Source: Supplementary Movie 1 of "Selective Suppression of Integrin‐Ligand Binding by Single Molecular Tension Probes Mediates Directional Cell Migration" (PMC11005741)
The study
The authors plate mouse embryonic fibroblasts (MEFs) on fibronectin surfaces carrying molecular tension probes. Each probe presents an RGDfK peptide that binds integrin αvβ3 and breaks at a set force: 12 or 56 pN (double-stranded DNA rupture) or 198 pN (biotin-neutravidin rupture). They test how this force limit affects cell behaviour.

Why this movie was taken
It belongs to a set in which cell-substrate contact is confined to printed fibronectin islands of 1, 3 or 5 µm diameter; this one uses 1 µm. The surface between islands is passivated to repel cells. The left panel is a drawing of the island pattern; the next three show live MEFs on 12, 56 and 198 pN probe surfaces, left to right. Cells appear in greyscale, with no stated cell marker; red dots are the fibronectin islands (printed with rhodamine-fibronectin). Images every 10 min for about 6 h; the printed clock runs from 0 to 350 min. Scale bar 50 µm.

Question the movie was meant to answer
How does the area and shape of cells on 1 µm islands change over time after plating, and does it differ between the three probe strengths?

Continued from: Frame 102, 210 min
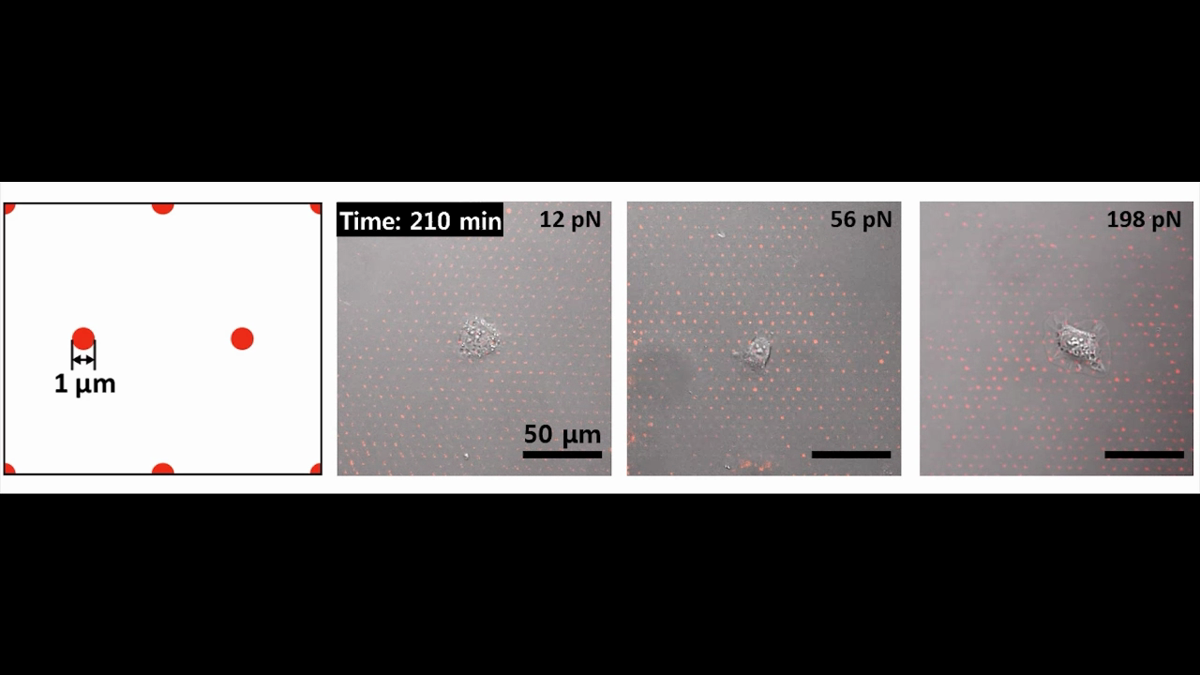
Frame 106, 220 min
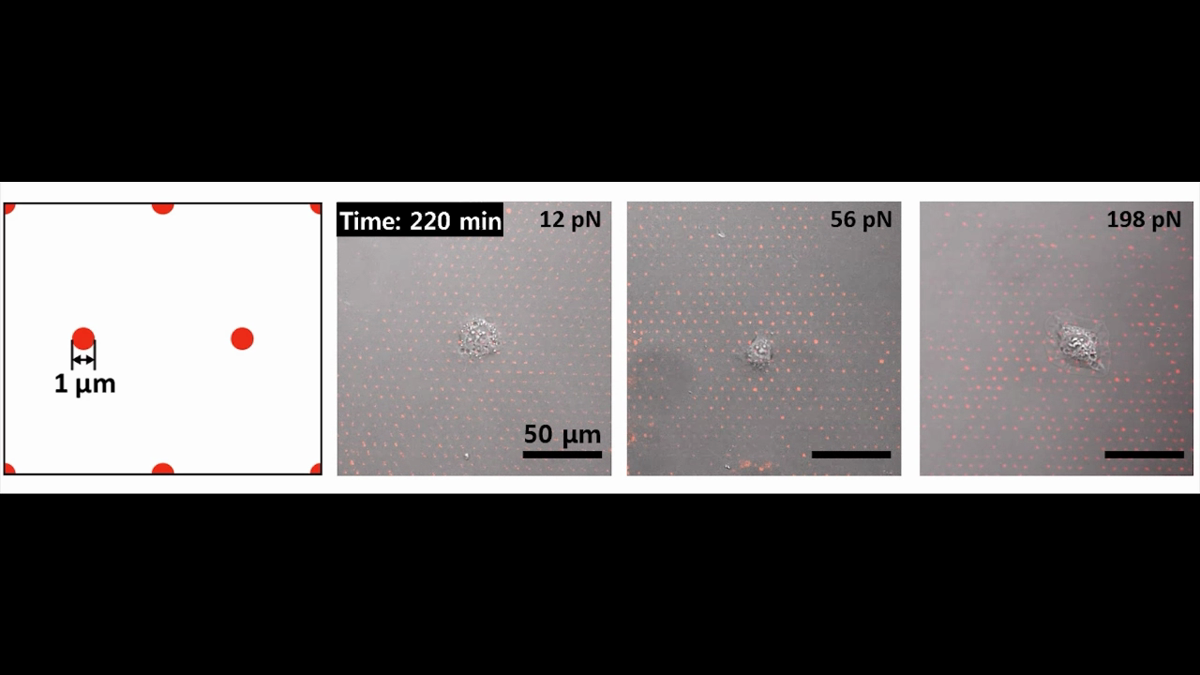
The 56 pN fibroblast completes the inward pull that began when its lower corner let go. The ragged tuft on its left flank, the last clear outlying projection, is withdrawn in one 10 min step, and its right flank loses its smooth, taut look. With few outlying contacts left to resist it, cortical actomyosin probably draws the cell toward a rounder form. The cell does not detach: it stays over the same islands, with a rough, granular margin along its lower side that may be small ruffles or residual contacts. Its history is therefore repeated anchoring and release rather than steady net spreading.

The 198 pN fibroblast's thick body becomes more diamond-shaped, with a shorter but still pointed lower-right end, while the thin lamella around it stays spread and hardly moves. Body shape and spread area can thus change separately: central tension may ease or shift without the outer contacts letting go. The 12 pN fibroblast stays broad and granular, with a slightly more even outline but no clear gain in area.

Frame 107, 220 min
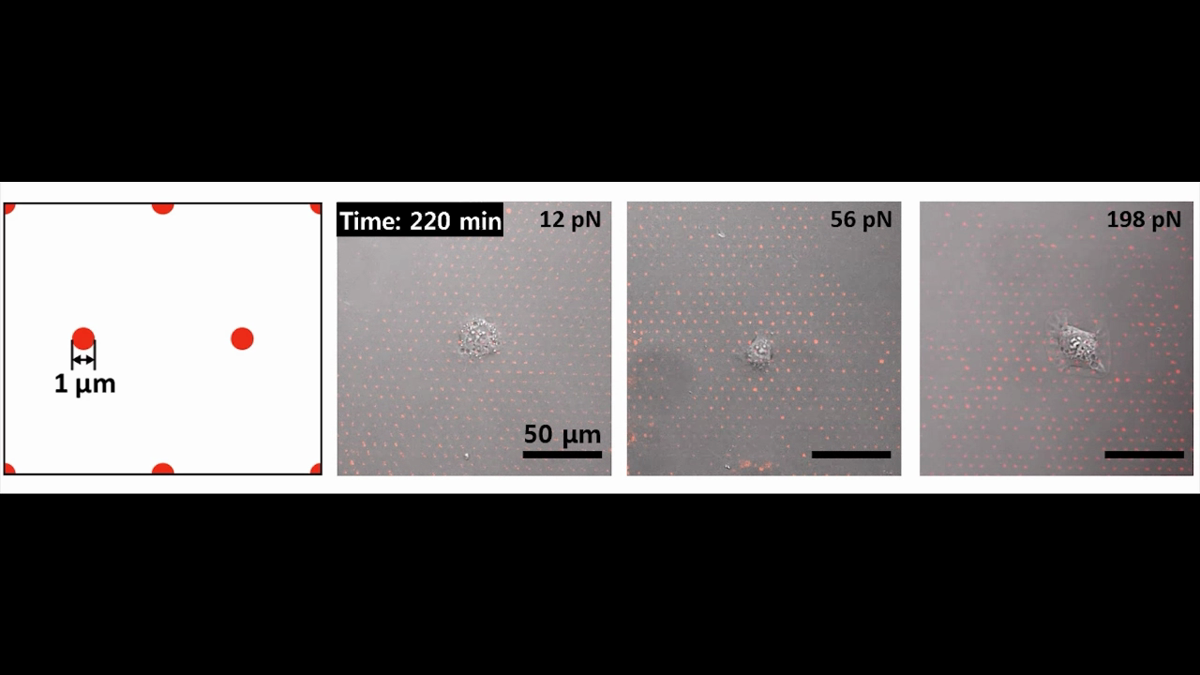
The 198 pN fibroblast keeps a broad, thin lamella while its thick body is pulled into a sharper shape, so its spreading and its contraction act on different parts of the cell. The lamella's outer edge reaches about 40 µm across, spans several islands and hardly moves. Inside it, the body becomes a more angular diamond with a straight upper flank and a longer, pointed lower-right end. Ridges stand out more clearly in the upper-left lamella, and short spikes mark the upper-right corner. Actomyosin is probably tightening between contacts under the sheet, with the ridges as folds or actin bundles along lines of tension. The sheet now covers about a fifth more area than at the start and about twice that of its smallest spread near 60 min, so withdrawal in the first hour was followed by a full recovery.

The clock still reads 220 min and the 12 and 56 pN cells are unchanged, because the 198 pN panel again steps ahead of the clock.

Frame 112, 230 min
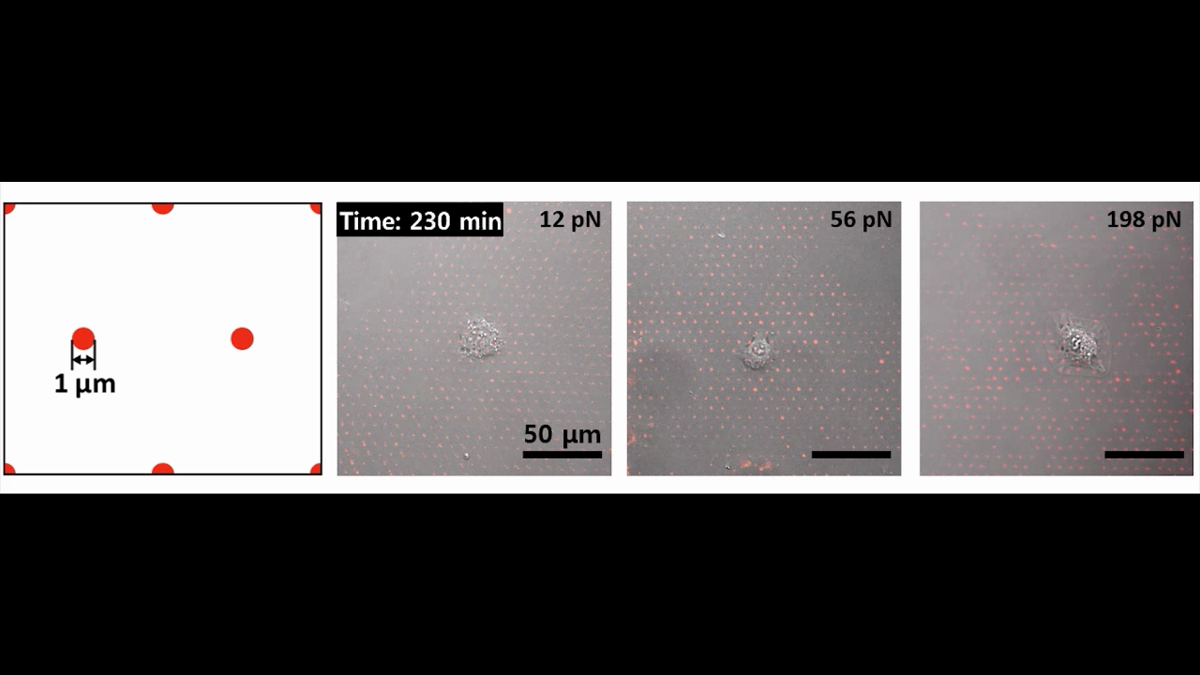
The 12 pN fibroblast breaks its round symmetry more clearly than at any time since it flattened. Its upper-left flank draws in while the lower-left margin stays out near islands, leaving a lopsided, notched outline, and the granules shift within the thin body. Contacts along the withdrawn flank probably let go while neighbouring ones held, so even on the weakest probes the margin can be retained locally. Area does not clearly grow, so this is redistribution rather than spreading.

The 56 pN fibroblast tidies its margin without further contraction: its rough lower edge smooths into a curved rim, and a narrow projection now leaves its upper side between two inward-curving edges. This fits cortical tension pulling against one remaining or renewed contact at that end, and its area stays about the same over the same islands.

The 198 pN fibroblast's thick body shortens and loses its crisp diamond corners, while the thin lamella and its upper-left ridges remain spread around it. Tension on the body has probably eased or been redistributed without the outer contacts failing, again separating body shape from spread area.

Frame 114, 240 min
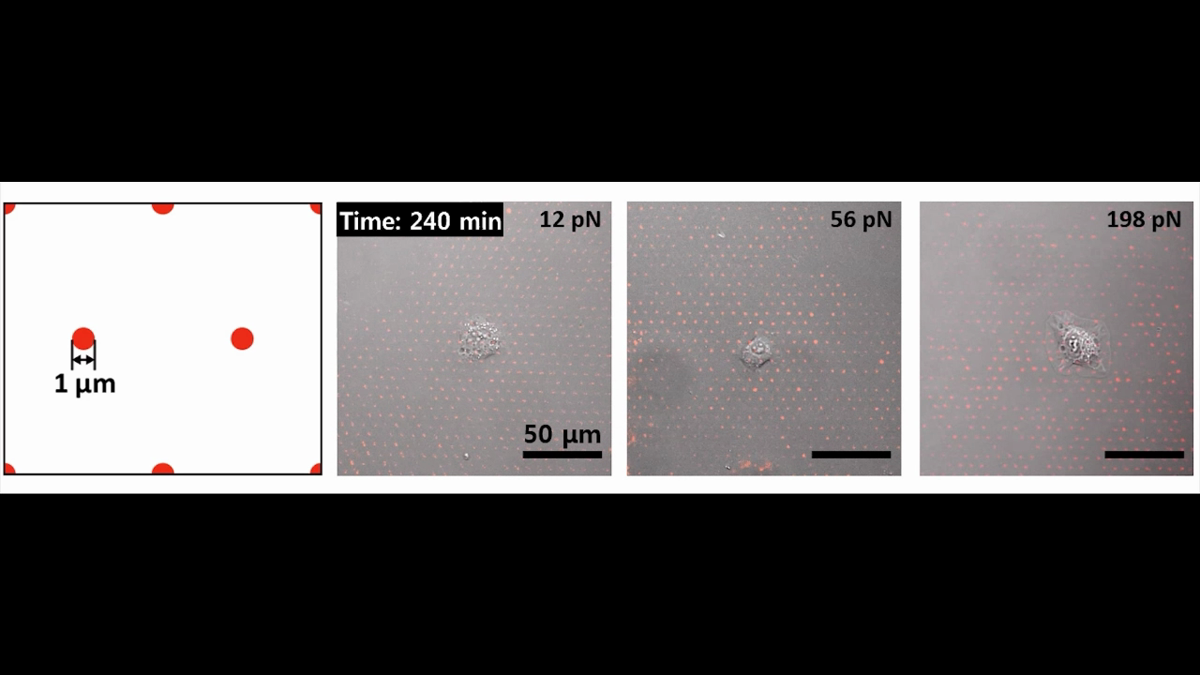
The 198 pN fibroblast is consolidating its lamella rather than enlarging it. Its upper-left margin, ragged at 230 min, becomes a smooth, continuous lobe with ridges running from the body toward the edge, while the other margins stay almost in place. Actin polymerisation has probably filled membrane in between contacts on neighbouring islands. The thick body becomes broader and more rounded, yet the pointed lower-right arm and lower-left strand persist. This supports eased cortical tension on the body while outer anchors hold, although adhesion and force are not visible directly.

The 56 pN fibroblast moves its corners again. The upper projection seen at 230 min is withdrawn, and the lower margin now runs straight between points on its two lower flanks. Losing its long-held corner therefore did not end protrusion, and the cell is probably testing nearby islands in turn, with no area gained so far.

The 12 pN fibroblast remains broad and granular, with only small changes in outline, so its lopsided shape at 230 min has not developed into a lasting direction of spreading.

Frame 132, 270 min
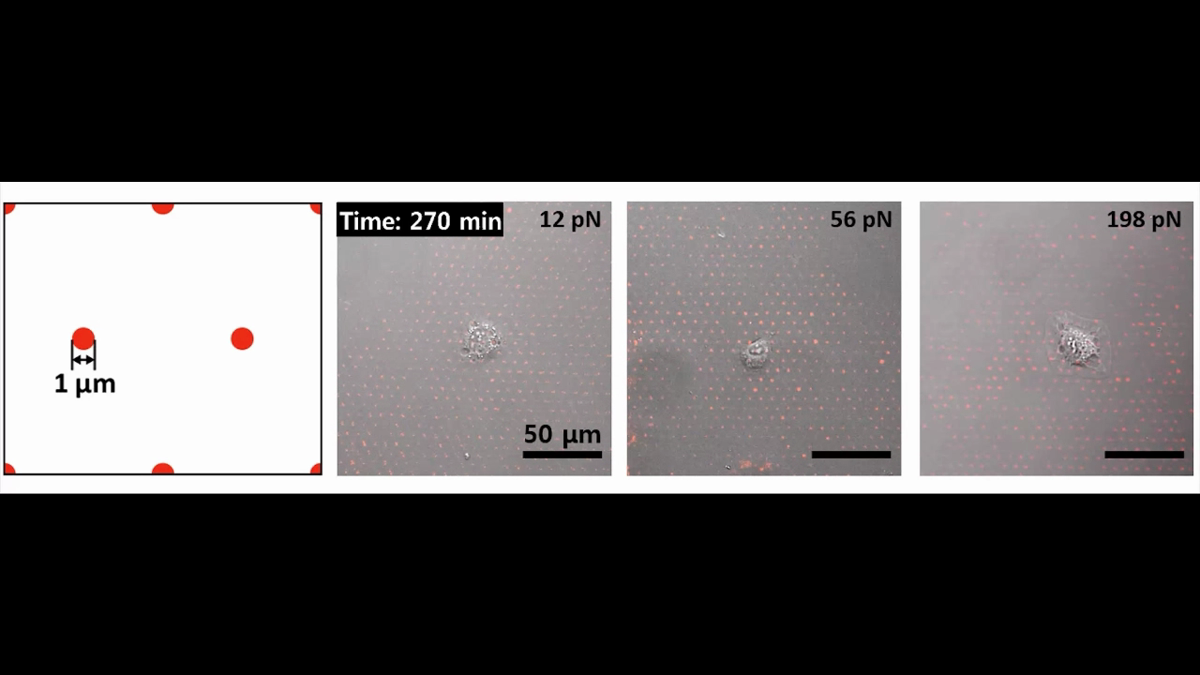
The 198 pN fibroblast now holds its spread area in a near-steady state. The outer edge of its thin lamella scarcely moves over 30 min, while the thick body inside keeps reshaping, narrowing slightly by 260 min and looking broader again by 270 min. The ridged upper-left lobe and pointed lower-right arm both persist. Edge protrusion and retrograde flow are probably close to balance, with contacts on many islands sharing the load. This supports consolidation of the lamella and contrasts with its rapid loss in the first hour.

The 56 pN fibroblast fails to build on its renewed probing. Its angular flanks give way to a small, rounded body with only a short margin on one side, so the extensions seen at 240 min probably gained no lasting anchors.

The 12 pN fibroblast stays granular, but its outline becomes uneven again, with short projections at its lower left. That margin may be holding locally, but without clear area gain.

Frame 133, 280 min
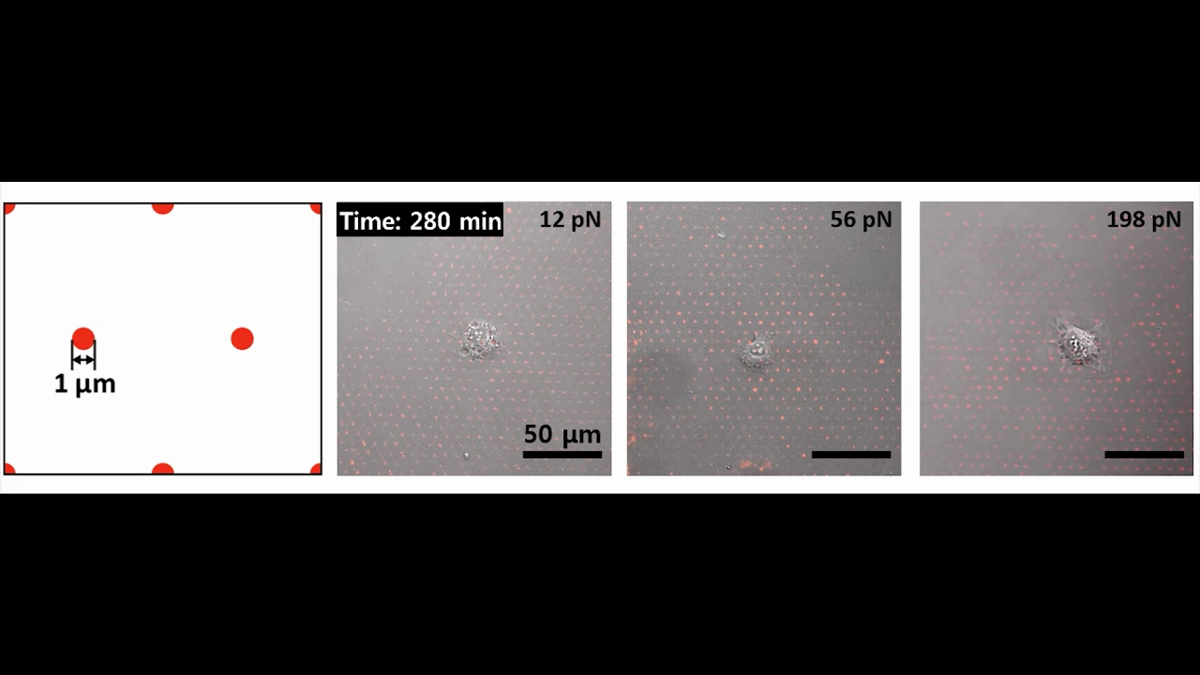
The 198 pN fibroblast gives up part of its upper lamella while its other margins hold. Between the ridged upper-left lobe and the upper-right corner, the thin edge withdraws a few micrometres, roughly one island spacing, and now curves inward. At that corner a thicker arm points to an island, and the upper flank of the body becomes straighter. Actomyosin is probably pulling membrane off the passivated gap between contacts that still hold. Short strands on the left and lower-left flanks also stand out more, as expected if tension is focused on discrete anchors.

The 56 pN fibroblast regains a thin, uneven margin around its small body, so it is probing again, without clear lasting spread. The 12 pN fibroblast keeps a small, rounded lobe at its lower left, in the same place as at 270 min, so that part of its margin holds for more than one image even on the weakest probes.

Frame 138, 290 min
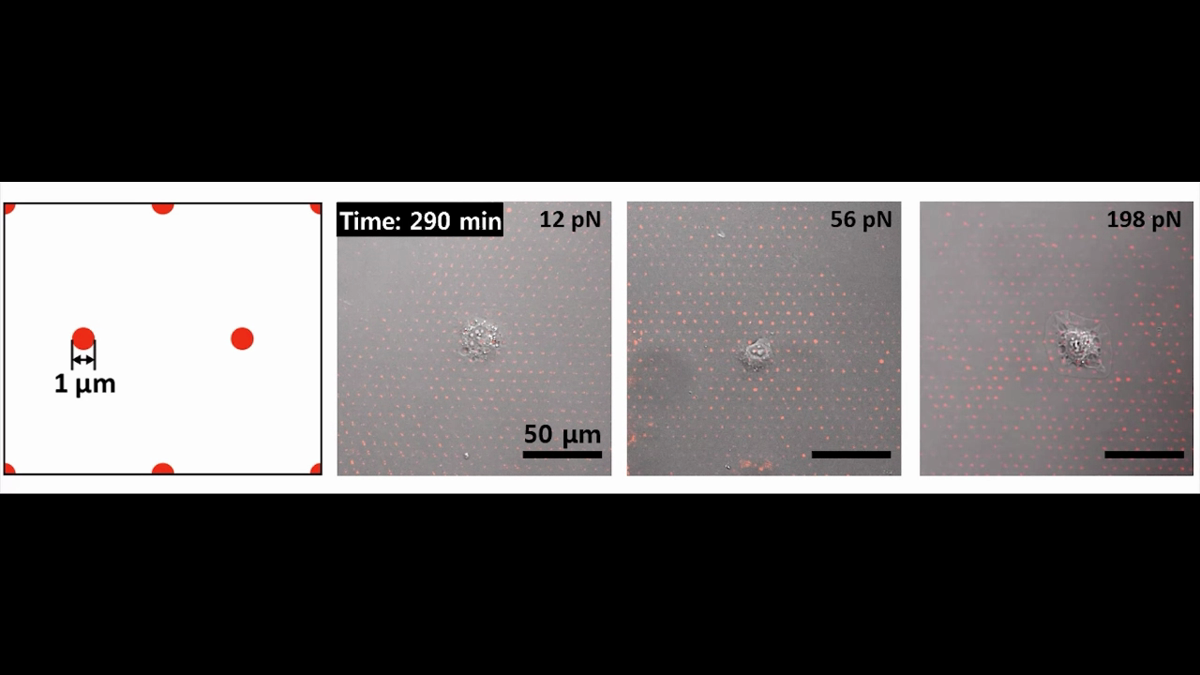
The 198 pN fibroblast refills the upper lamella it had lost 10 min earlier, so that withdrawal was a local, reversible fluctuation. The inward-curved edge between the upper-left lobe and the upper-right corner becomes a nearly continuous, gently sloping margin, while the other outer margins barely move. Actin polymerisation probably pushed membrane back across the passivated gap between corner contacts that never let go, which would make recovery quicker than spreading onto new islands. At the same time the thick upper-right arm fades and the straight upper flank of the body rounds off, so tension along that side has probably eased. The rounded, window-like patches that have ringed the body for about 100 min remain along its left and right flanks, perhaps vacuoles or thin cytoplasm between anchored supports; the lower-right arm persists.

The 56 pN fibroblast keeps its small body and uneven margin, and the 12 pN fibroblast stays broad, granular and roughly round. Neither shows clear area gain.

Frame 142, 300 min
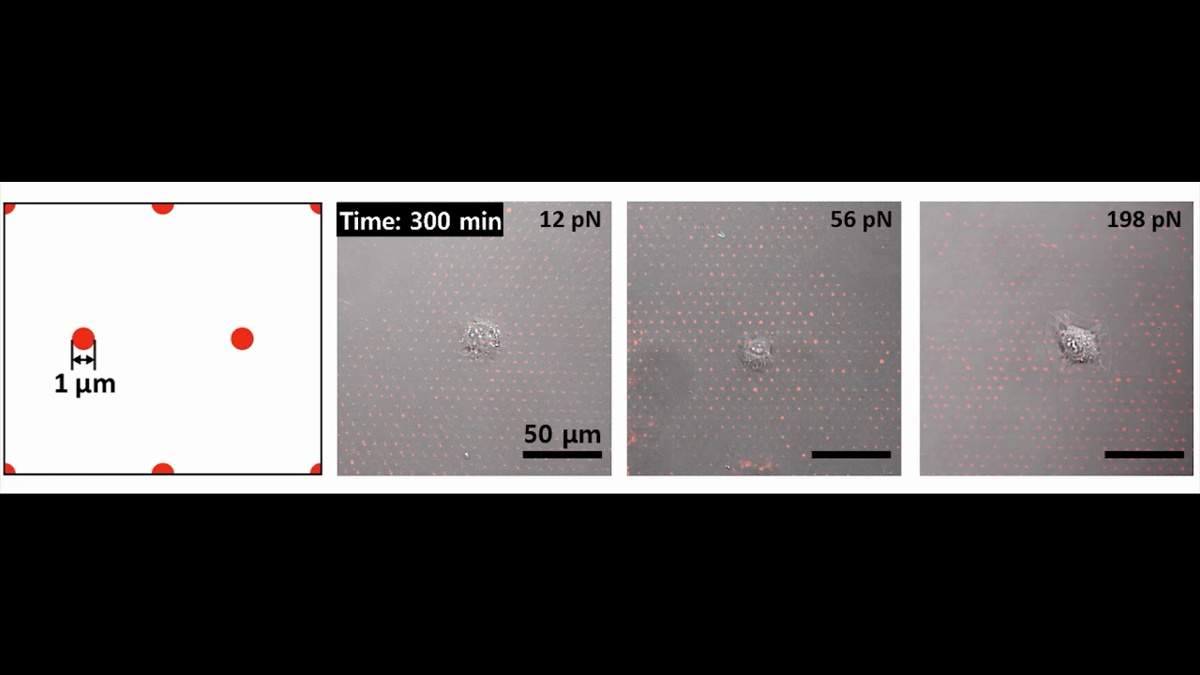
The 198 pN fibroblast contracts its thick body again without giving up its spread area. The body becomes denser and more angular, with a straight, sloping upper flank, while the outer edge of the lamella stays almost in place. Several of the rounded, window-like patches on its flanks close or shrink, especially on the right, after lasting well over an hour, as if the contracting body squeezed them out. The lower-right arm thins but still reaches its outer point, and the ridges in the upper-left lobe stand out more. Actomyosin is probably drawing the cell centre together while the load passes through these ridges and arms to island contacts that hold.

The 12 pN fibroblast's lower-left lobe is still out, now drawn a few micrometres beyond the body, and makes its outline squarer; it is the longest-lived local protrusion of this cell, probably over one or two islands. The 56 pN fibroblast loses its upper-right point and shows a ragged margin along its lower side, so protrusion shifts around its edge. Neither clearly gains area.

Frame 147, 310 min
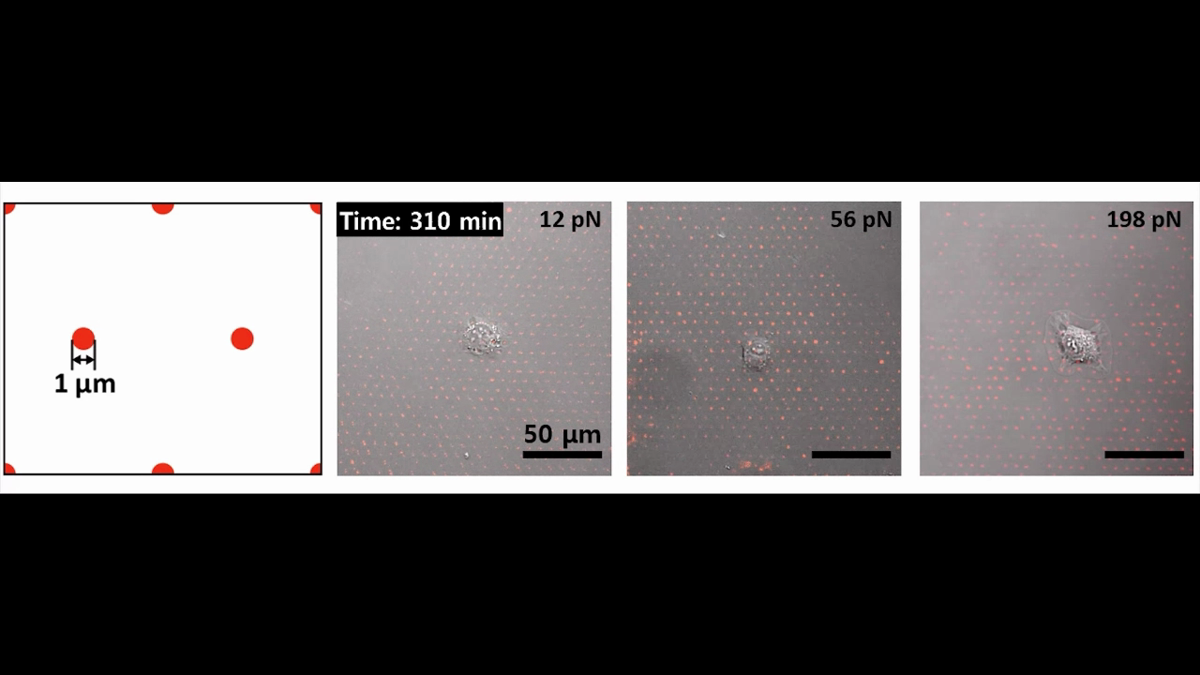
The 56 pN fibroblast reorganises its edge again, exchanging a ragged margin for a short, straight side. The uneven fringe on its lower-left flank withdraws within one 10 min step. The left flank becomes nearly vertical over roughly one island spacing, and the cell looks boxier, with a granular rim around the body. Cortical actomyosin is probably pulling that side taut between contacts on neighbouring islands, but a single step cannot show whether they will last. A small projection also returns near its upper-right corner. Protrusion is still moving around the perimeter, with no clear gain in area.

The 12 pN fibroblast withdraws its lower-left lobe and becomes more compact and even in outline, so a local contact that had held for about 40 min was not kept. The 198 pN panel shows the same image as at 300 min, so it says nothing about whether that cell's anchors held during this step.

